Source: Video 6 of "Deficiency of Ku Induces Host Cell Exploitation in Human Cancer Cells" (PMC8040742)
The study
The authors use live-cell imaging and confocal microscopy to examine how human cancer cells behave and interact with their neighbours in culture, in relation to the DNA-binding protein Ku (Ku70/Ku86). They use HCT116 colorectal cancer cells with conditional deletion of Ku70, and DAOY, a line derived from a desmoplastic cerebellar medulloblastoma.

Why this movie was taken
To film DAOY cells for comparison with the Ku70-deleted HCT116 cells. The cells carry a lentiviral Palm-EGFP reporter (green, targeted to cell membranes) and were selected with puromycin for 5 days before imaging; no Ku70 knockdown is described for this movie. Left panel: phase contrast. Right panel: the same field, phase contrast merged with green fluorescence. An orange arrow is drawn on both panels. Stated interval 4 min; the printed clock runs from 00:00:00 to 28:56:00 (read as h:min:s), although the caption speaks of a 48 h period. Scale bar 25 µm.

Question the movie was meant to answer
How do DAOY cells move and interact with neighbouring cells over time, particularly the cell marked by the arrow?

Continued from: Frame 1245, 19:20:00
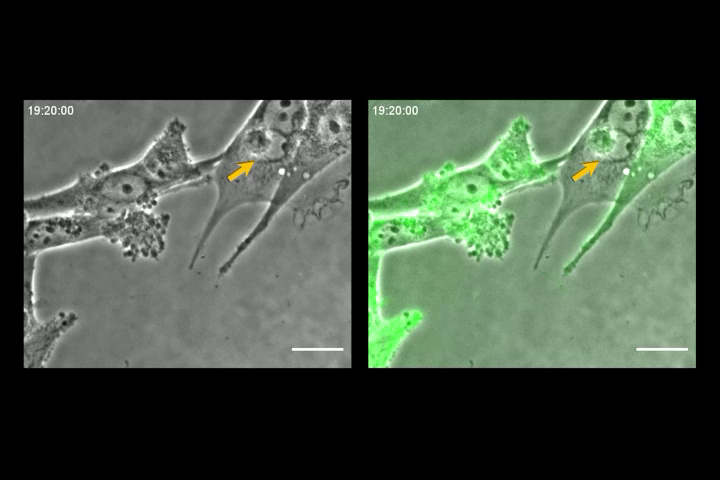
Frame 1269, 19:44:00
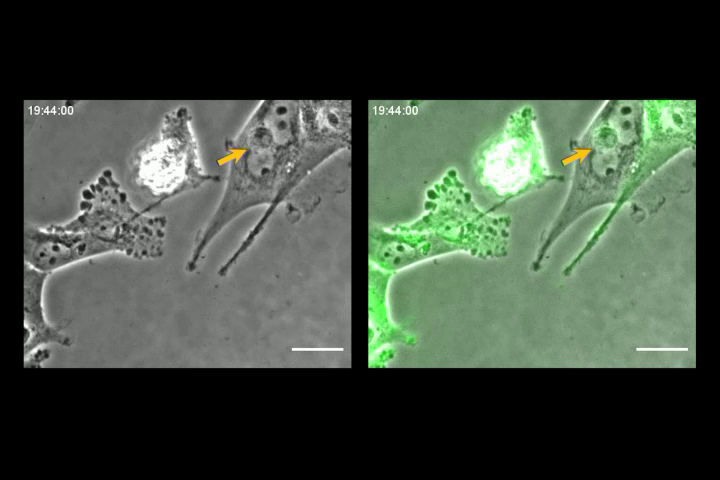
The bridge fails within one 4-minute step. By 19:24 the central cell's rear has let go, and by 19:32 its body has recoiled into a thick, blebbing, phase-bright mound against the pointed cell. This fits stored actomyosin tension released when the rear adhesions gave way, and it is too abrupt and one-sided to suggest mitotic rounding. A thin strand, probably a retraction fibre, still runs toward the fan-shaped blebbed cell. Mound and pointed cell stay in contact, but the pointed one had its own nucleus before the recoil and is a separate cell. The blebbed cell pushes a knobbed lobe into the space just freed, so spreading there had probably been blocked.

Pulled free of the bridge by 19:28, the low-reporter host keeps its cargo. The body is now a sharply outlined, Palm-EGFP-positive disc between two well-separated nuclei, each with dark nucleoli, so the released second nucleus regains a rounder shape. The bright crescent fades, so it was not a stable vacuole space. The lower cell's protrusion withdraws again.

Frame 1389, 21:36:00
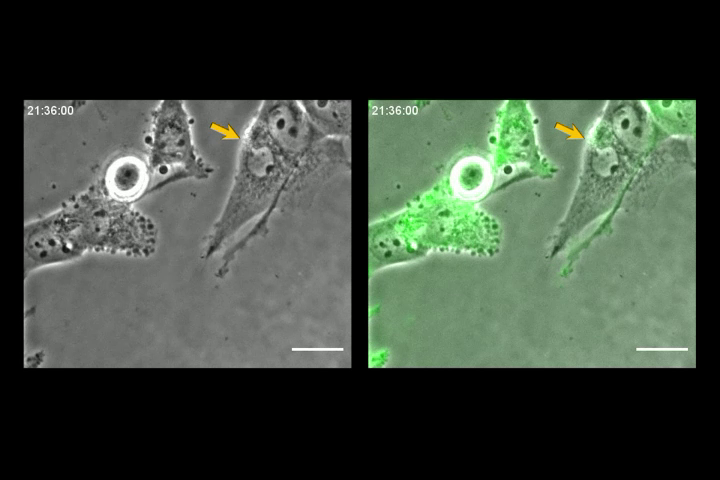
The rounded cell on the former bridge now looks like one that could be entering mitosis. Its blebbing mound first elongates toward the fan-shaped blebbed cell by 20:00, then after 20:40 draws into a smooth, phase-bright sphere that is still undivided at 21:36. Such even rounding fits mitotic cortical tension, but detachment after the recoil could mimic it and no chromosomes are resolved. The pointed cell parts from it. The fan cell's blebs shrink after 20:20, probably as cortical pressure eases.

In the low-reporter host, the compact body moves from between the nuclei to the free margin by about 20:20, bulging there above the lower nucleus. By 21:36 its outline blurs, but Palm-EGFP remains. Degradation, flattening or partial exit could explain this; neither release nor digestion is shown. The right-hand cell's lamella spreads while its trailing process thins.

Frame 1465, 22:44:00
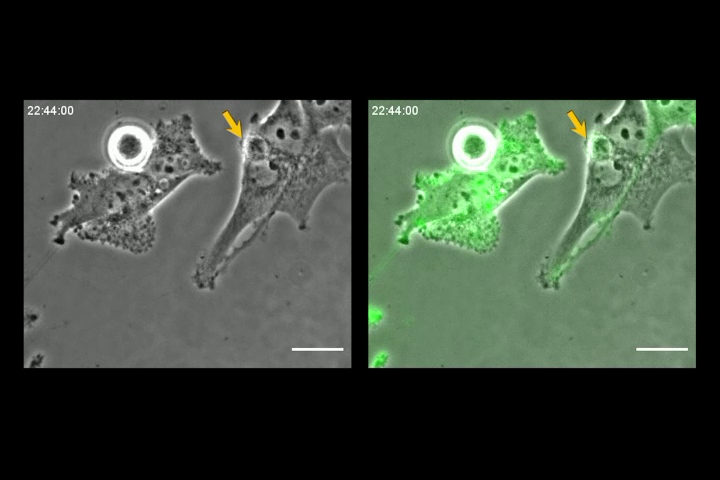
The low-reporter host retains its cargo: the compact body regains a sharp, round outline from 21:56 and by 22:44 sits against the free margin beside the lower nucleus, granular and rimmed by Palm-EGFP. This makes the degradation or partial exit I raised at 21:36 unlikely; it had probably shifted in depth or flattened briefly. The rim fits cargo membrane or a vacuole wall, but a cell pressed on top would look similar. The host's tail lengthens and ends in a knobbly, blunt tip, while the right-hand cell's lamella draws into spikes, as expected when tension pulls between adhesions.

A neighbour with many nucleoli crawls onto the fan-shaped blebbed cell. Its rear releases between 22:08 and 22:24, leaving a thin retraction fibre as its nucleus moves forward. The pointed cell's rear releases by 22:32.

The sphere stays undivided, about two hours after rounding began at 20:40. Mitotic delay is possible, but loose attachment or stress now deserves more weight.

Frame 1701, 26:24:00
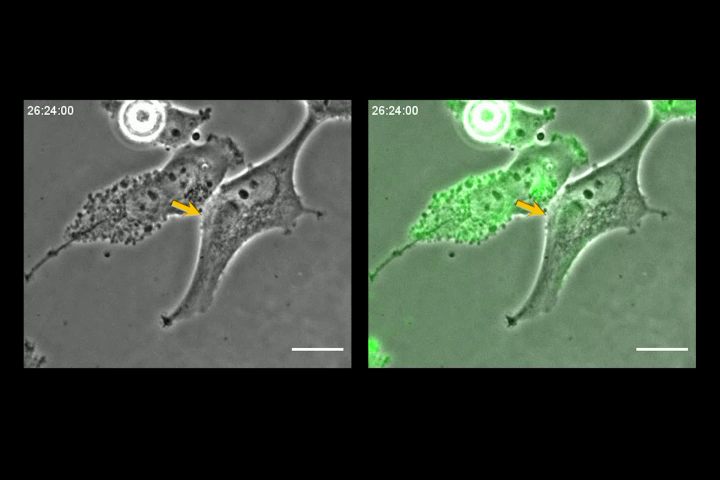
The compact body slides across the host's second nucleus rather than dissolving. It rests beside that nucleus until about 23:28, covers it from about 23:36 to 23:52 with the nucleolus still showing at the edge, and separates again from 24:00 to 24:52. At 25:00 the two overlap once more and share one phase-bright oval outline, which is still there at 25:12. This outline is therefore probably the body stacked on the nucleus, not good evidence for a vacuole. From 25:40 to 25:52 the nucleus emerges again as a pale cap with its dark nucleolus. By 26:24 the body is flatter and fainter in phase, but its Palm-EGFP stays above the host's level. No release is visible and breakdown is not shown. Repeated overlap places the body in the nuclear region, while leaving open whether it lies in a vacuole or presses on the host from outside.

The host's tail and the adjacent process close their gap by 25:12, through overlap or adhesion; fusion is not shown. The blebbing cells to its left reach the host by 24:00 and stay in contact, while their rear thins to a fibre.

The sphere remains undivided more than five hours after rounding and defocuses, favouring detachment or mitotic arrest over normal mitosis.

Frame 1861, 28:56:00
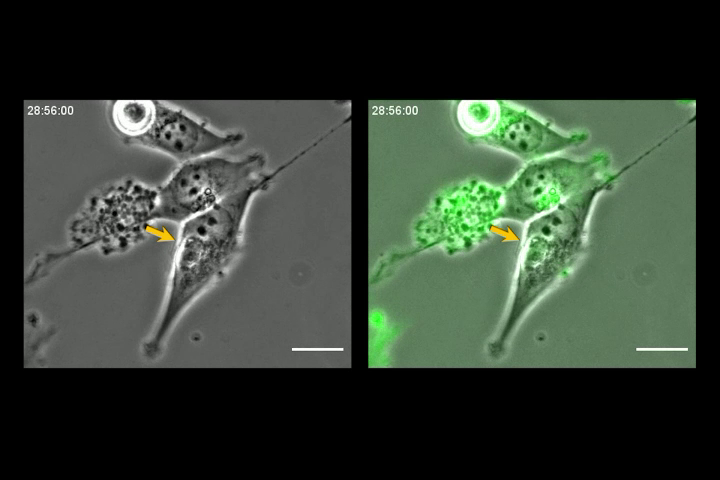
The low-reporter host still carries Palm-EGFP-positive material, most clearly near its arrowed margin at the end. The pale, smooth oval beside its main nucleus from 27:04 to 27:44 is probably the second nucleus: it lies where that nucleus last showed, it contains a dark, nucleolus-like spot, and faint label is spread over one side of it. The bright edge at 27:40 could be the flattened body or the nuclear margin. The oval softens by 28:04, and by 28:56 a rounded, granular profile with dark clumps and patchy Palm-EGFP occupies the area, with only one nucleus now clear, so body and second nucleus may overlap again. The body's label at the end is still about twice the host's, which gives no sign of digestion. In other adherent cells, the last stage of entotic degradation takes more than 24 hours [PMC5624876], so the movie may simply stop too early.

The host narrows into a spindle. Its side spike withdraws by 28:28 and its upper process draws out into a thin strand, as expected when contraction outlasts adhesion. The many-nucleoli neighbour spreads its lamella along the host, then pulls it back, leaving a bright boundary between them. That cell also parts partly from the blebbing cell, which contracts into a densely blebbed mound. The sphere remains undivided after about eight hours, making normal mitosis very unlikely.

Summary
DAOY cells move by extending actin-rich protrusions, contracting and releasing old adhesions, and these forces keep remaking their contacts. The arrowed structure begins as two bodies pressed together between a central group and an elongated, low-reporter neighbour. One is a nucleated cell; at 03:56 it recoils and becomes the blebbing cell on the bridge. The other is a compact, Palm-EGFP-positive body about 12 to 14 µm across, and it can be followed for the rest of the movie. It crosses the central cell (05:00 to 07:20) and enters the outline of a different low-reporter cell, the binucleate member of the group (about 07:50 to 08:30). It stays there until about 12:50, is exposed in a cleft (13:04 to 14:20), and is covered again by the same host from about 14:40. It then remains to the end, bending and repeatedly overlapping the host's second nucleus. Its label persists, so no digestion is shown. Nearby, a rounded cell divides (14:56 to 15:00), and the central cell's bridge recoils within one interval (19:20 to 19:24).

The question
The movie answers the question well for contact and movement, and partly for internalisation. DAOY cells adhere, overlap, slide along one another, pull apart and re-form contacts. The arrowed body moves through a series of partners: a nucleated cell, the central cell, then the low-reporter host twice, with an exposed period between. This fits repeated entry and exit, but a body moving over cells or under their edges would look similar in places. Retention from 15:08 onward, when the right-hand cell leaves and host cytoplasm surrounds the body, and the crescent nucleus at 18:16 to 19:20 are the best evidence for internalisation. The bright oval at 25:12 is weaker evidence, because the body then lies over the second nucleus. Full enclosure, a nucleus inside the body, and its life or death are not shown. Entosis and phagocytic uptake cannot be separated. With no comparison condition here, the movie cannot test Ku70's role.

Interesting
First, the body seems able to leave a host and be taken back intact. In MCF7 entosis, 4 of 13 followed inner cells left their host [PMC5624876], so exit has precedent. I am moderately confident of exit and re-entry in outline, less that the body was ever sealed in. Three-dimensional imaging with differently labelled host and cargo membranes would test this; ROCK inhibition would test whether entry depends on contractility.

Second, the host has two nuclei by about 00:36, hours before the body arrives, so its binucleation was not caused by this uptake. The body later bends the second nucleus, which rounds up again when the body moves. Confidence is high for the order, moderate for direct pressure. A nuclear marker would settle it. A nuclear marker, LC3 and LAMP1 would also show whether the body is a whole cell and whether lysosomes reach it.

Third, one rounded cell divides after at least an hour and a half of rounding, whereas another, rounded after its adhesions failed, stays undivided for about eight hours. A third blebs for hours, with smaller blebs when it flattens from about 18:52. Adhesion may limit cortical pressure, while the lasting sphere could be detached or mitotically arrested. I am moderately confident in the first link, less in the second. Myosin inhibition, varied substrate adhesion, and histone and caspase reporters would test them.

